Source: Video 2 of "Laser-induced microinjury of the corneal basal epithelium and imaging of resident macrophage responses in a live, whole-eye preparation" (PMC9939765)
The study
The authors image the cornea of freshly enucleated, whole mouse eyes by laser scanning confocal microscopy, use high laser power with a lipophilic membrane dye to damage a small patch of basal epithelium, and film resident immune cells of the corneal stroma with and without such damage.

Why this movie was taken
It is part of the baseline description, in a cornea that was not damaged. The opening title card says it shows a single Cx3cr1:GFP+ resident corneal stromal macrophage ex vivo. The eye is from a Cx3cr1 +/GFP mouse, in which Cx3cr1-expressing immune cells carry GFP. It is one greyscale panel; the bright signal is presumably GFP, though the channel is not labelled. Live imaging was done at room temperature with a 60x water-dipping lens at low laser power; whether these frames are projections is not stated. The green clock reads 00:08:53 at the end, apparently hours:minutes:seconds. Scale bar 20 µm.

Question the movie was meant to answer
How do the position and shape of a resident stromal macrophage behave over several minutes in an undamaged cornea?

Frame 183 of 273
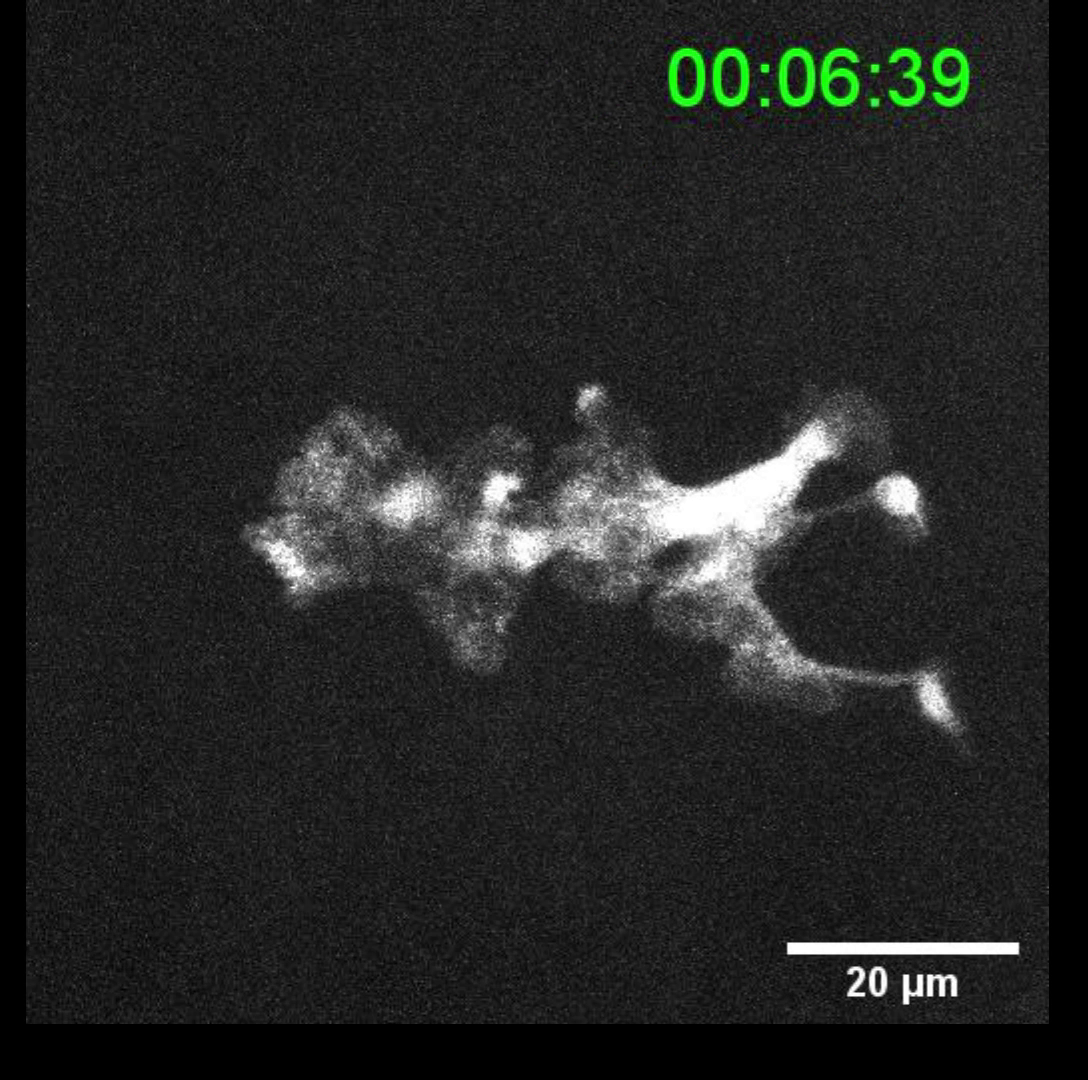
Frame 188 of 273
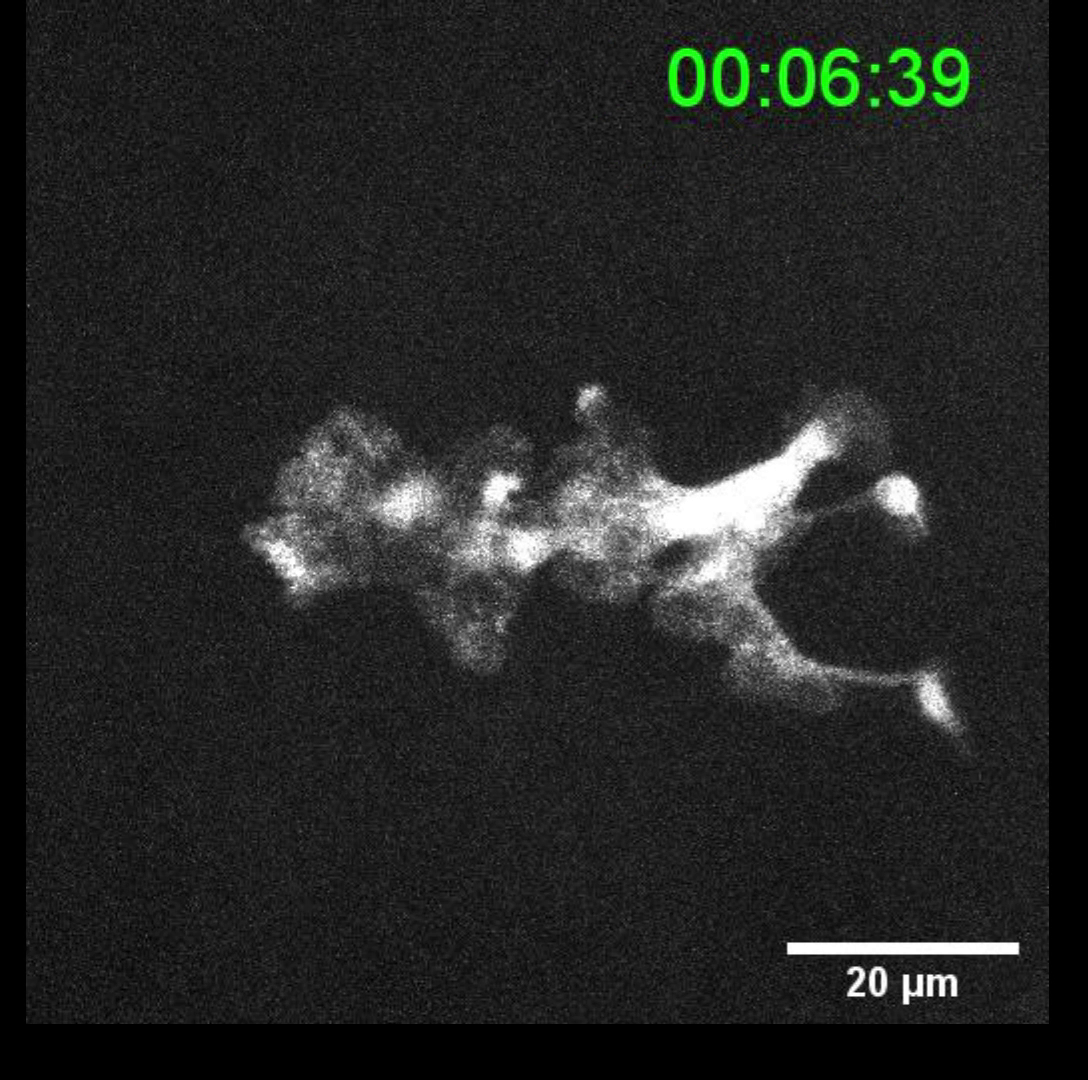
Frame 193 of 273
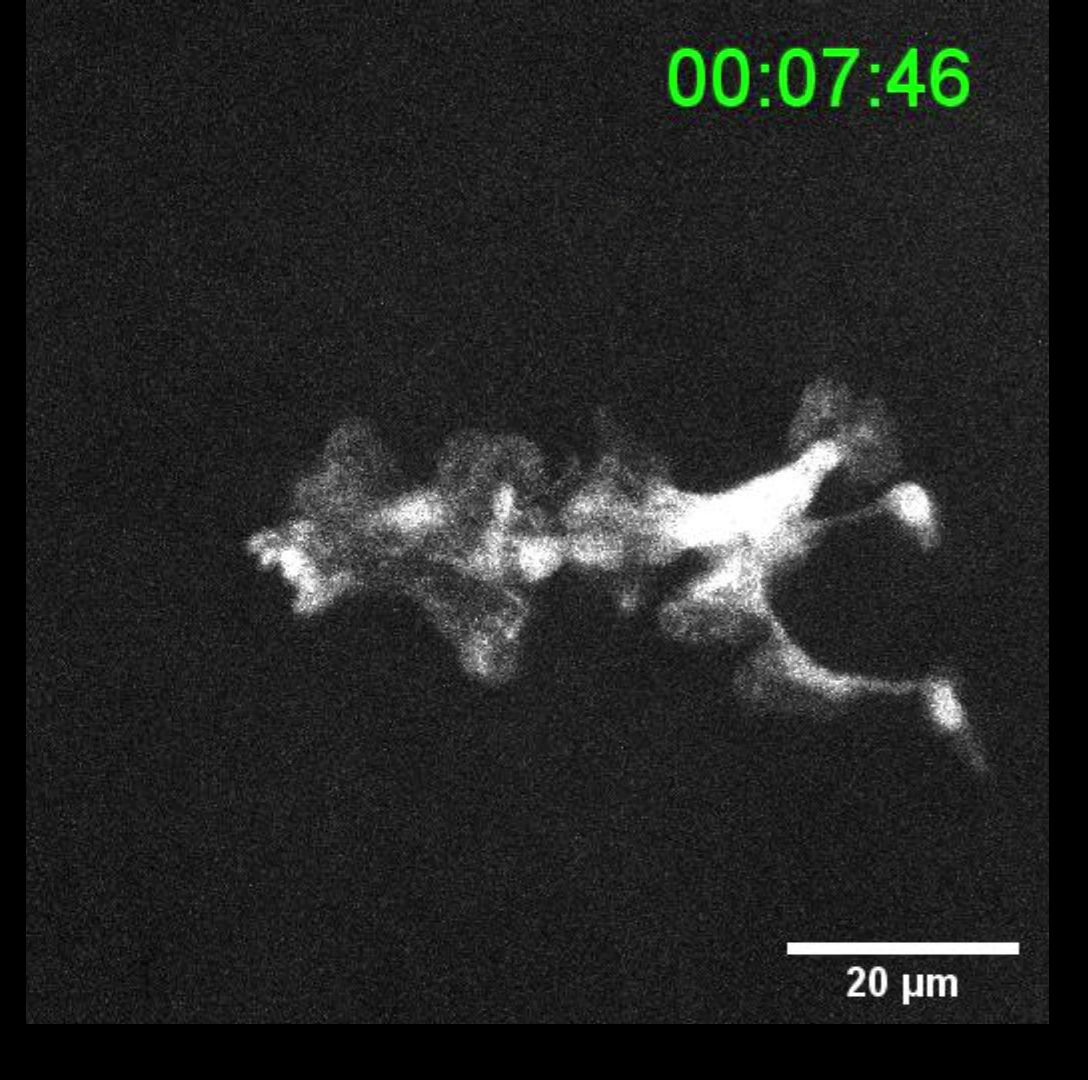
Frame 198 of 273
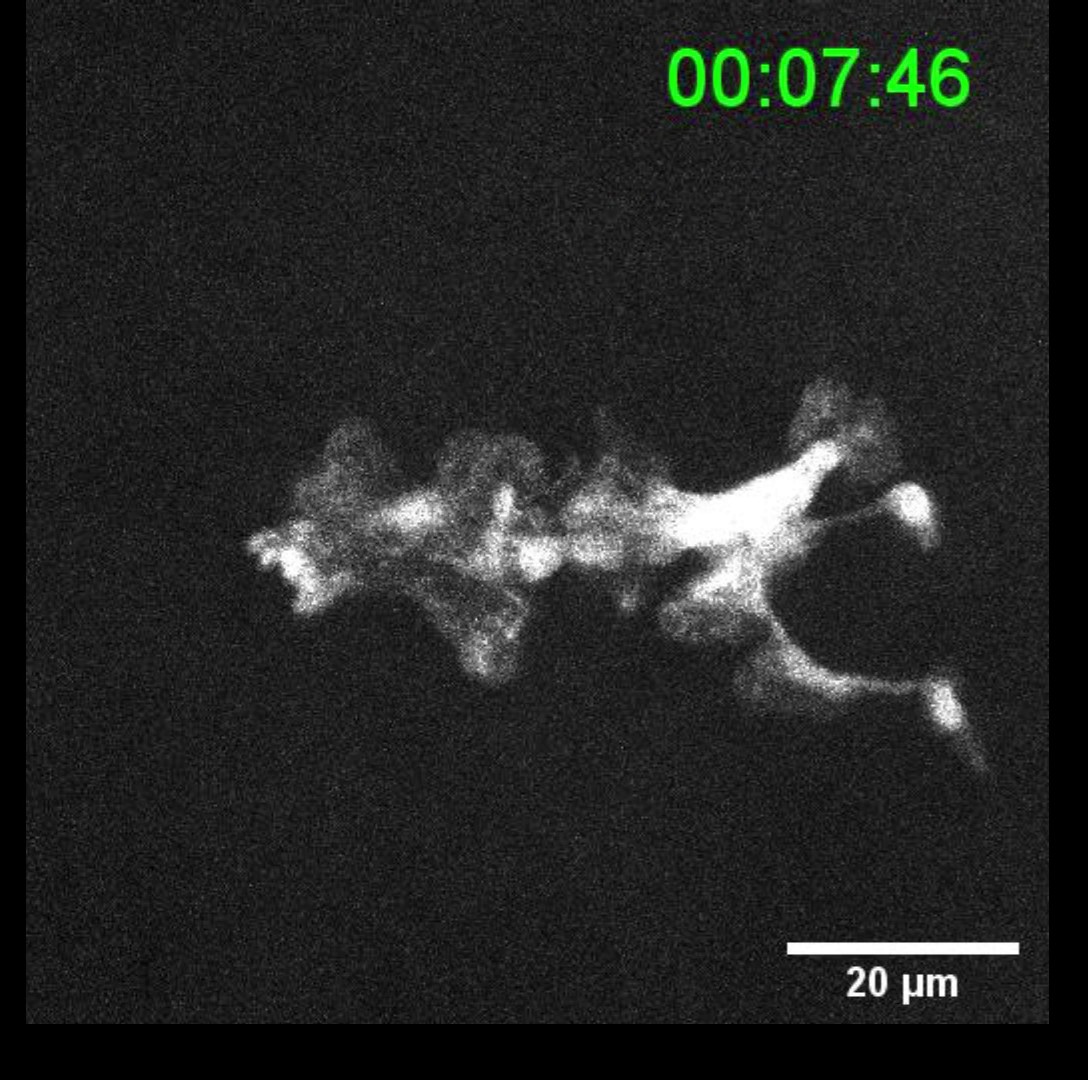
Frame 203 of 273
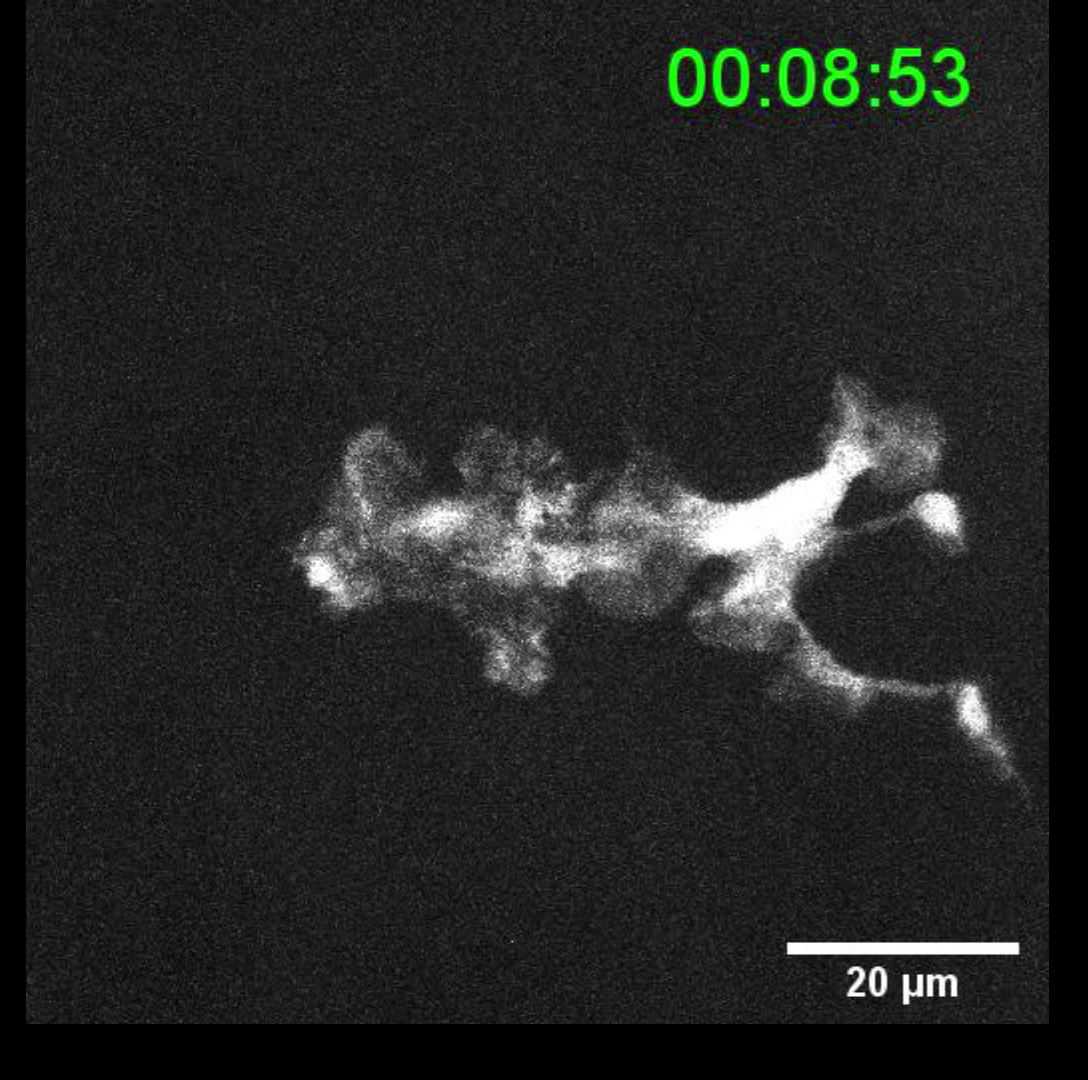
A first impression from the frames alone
A long-lived internal globule disperses in the same interval in which a new veil spreads beside it. Seen: a compact, round bright globule keeps its place between soma and far sheet from 0:00 to 7:46. At 8:53 it is no longer a separate ball. A horizontal bright streak runs from its place toward the soma, and the short bar above it has become a speckled cluster with small dark spots. In the same interval a smooth broad veil appears on the soma side, just below the streak, and the bright patch at the far tip shrinks. The notes treat the internal arrangement as stable throughout, so this is the main exception. Inference: thick cytoplasm may have been squeezed or drained out of a reservoir to supply a new sheet, which would link interior and edge. Established: in other cells, contractility can drive cytoplasm into protrusions. There is only one event, and a small tilt or focus change could flatten a ball in the image, although the soma and both process tips remain sharp.

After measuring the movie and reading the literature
Internal bright blob loosens; the veil just cycles
In one undamaged corneal macrophage a bright internal clump becomes less compact at the last time point, but the thin sheet said to be fed by it had already grown and shrunk at the same place several times, twice to a larger size while the clump was still compact.

The test that would settle this, a GFP balance in unsaturated z-stacks at 5-10 seconds, cannot be run on this file. What follows concerns one event in one cell, over nine images 66 seconds apart.

A resident corneal macrophage stays in place but keeps pushing out and withdrawing thin rounded sheets. The first reader saw a bright internal ball come apart just as a new sheet spread beside it, and suggested that the ball was drained to supply the sheet.

The ball does become less compact: its core falls from 209 to 187 grey levels and its brightest area from 525 to 191 pixels. That is the largest change in the series, but not a sudden end to a stable object. The bright area had been shrinking since the fourth image, and near-saturation hides earlier loss. A bright body remains in the last image, its box loses only 7% of signal, and falls of this size are common among bright parts of this cell. The streak toward the soma had appeared in four earlier images.

The sheet is the stronger evidence. It occupies the same spot throughout and grows in 5 of 8 steps. It was larger than in the last image at 4:26 and 6:39, with the ball still compact, in 16 of 16 and 15 of 16 measurement settings. It looks new because it had just retracted. The paper reports such cycling about every 2-3 minutes; our sampling cannot fix a period.

Some measurements point the other way. The ball's core dims slightly in 4 of 5 sheet-growth steps, and its changes correlate weakly and negatively with sheet area (-0.26 to -0.52, eight steps). Before the last step these are changes of about four levels in a clipped region. Total ball signal, by contrast, fell in only 2 of 5 growth steps and in all 3 loss steps. The neck between ball and soma tends to brighten as the sheet spreads (0.63, p 0.07), found after looking.

In the other undamaged movie one measured bead lasts 56 minutes, though near saturation.

Simple defocus is unlikely, since soma edges stay sharp, but local loss of depth coverage is untested, and this step has the largest drift.

Figure 6C appears to show this cell and plots four other processes; Figures 1 and 7 do not bear on it. Cytoplasmic flow into protrusions is known in zebrafish germ cells (PMC6391022). I conclude that ordinary sheet cycling coincided with gradual loosening of one bright spot; cause and mechanism remain untested.

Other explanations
1. Globule drained to supply the new veil (about 5%). For: 1 of 1 co-occurrence in the last step; weak negative core/veil trend above. Against: the veil grew in 4 earlier steps without globule dispersal, to a larger size in 2; in the last step the globule box lost 23 thousand and the veil gained 43-75, depending on the box.
2. Local z-truncation, tilt or drift (about 12%). For: largest lateral shift is in this step (26.9 px in x, about 2.4 µm); cell signal falls 9% over the movie. Against: simple blur that mimics the T8 core would cut soma-edge gradient from 24.5 to 9.8; measured 24.8. Local truncation is untested.
3. Weak coupling: a bridge of thick material toward the soma as the veil spreads (about 8%). For: neck brightness against veil area, Spearman 0.63, p 0.07. Against: found after looking, nine images, adjoining structures may overlap in projection.
4. Splicing, compression or display change: rejected. Held T8 frames are constant and clipped-pixel counts stable at 3704-4382.

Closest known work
Nearest: PMC9939765 (opened, keyword passages): same cell type and probably same cell; reports the cycling of processes, which accounts for the veil. Left as new: only that one internal bright spot loosened once, mechanism unknown.
PMC6391022 (opened, keyword passages): in zebrafish germ cells cytoplasm flows into blebs while other parts retract, total volume constant. Same as the proposed mechanism; differs in cell, in protrusion type, and in being measured at 2 s frames.
PMC7227427 (opened, keyword passages): corneal dendritic-cell kinetics and 3D shape in dry eye; those passages have nothing on internal clumps.
PMC9337749, PMC3989058 (search abstracts only): reviews of contractility-driven blebs. Seven searches returned no paper on such globules in corneal macrophages; that is weak evidence of absence.

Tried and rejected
Flux balance between globule and veil: not found, but displayed values are clipped. Correlations: box flux against veil area near zero; core mean against veil area weakly negative (against my reading). Upper middle lobe area against globule compactness 0.82: one of six lobes tested afterwards and both decline with time, so given no weight. Positive control: the area measure registers the plainly visible upper-lobe loss at T3-T4, 6153 to 3182 px. Apparent doubling of saturated area: rejected, clipped counts in single frames are stable. The core value in the held-frame test used an offset box and shows constancy only. My first statement that no negative relation exists was too broad and is corrected here.

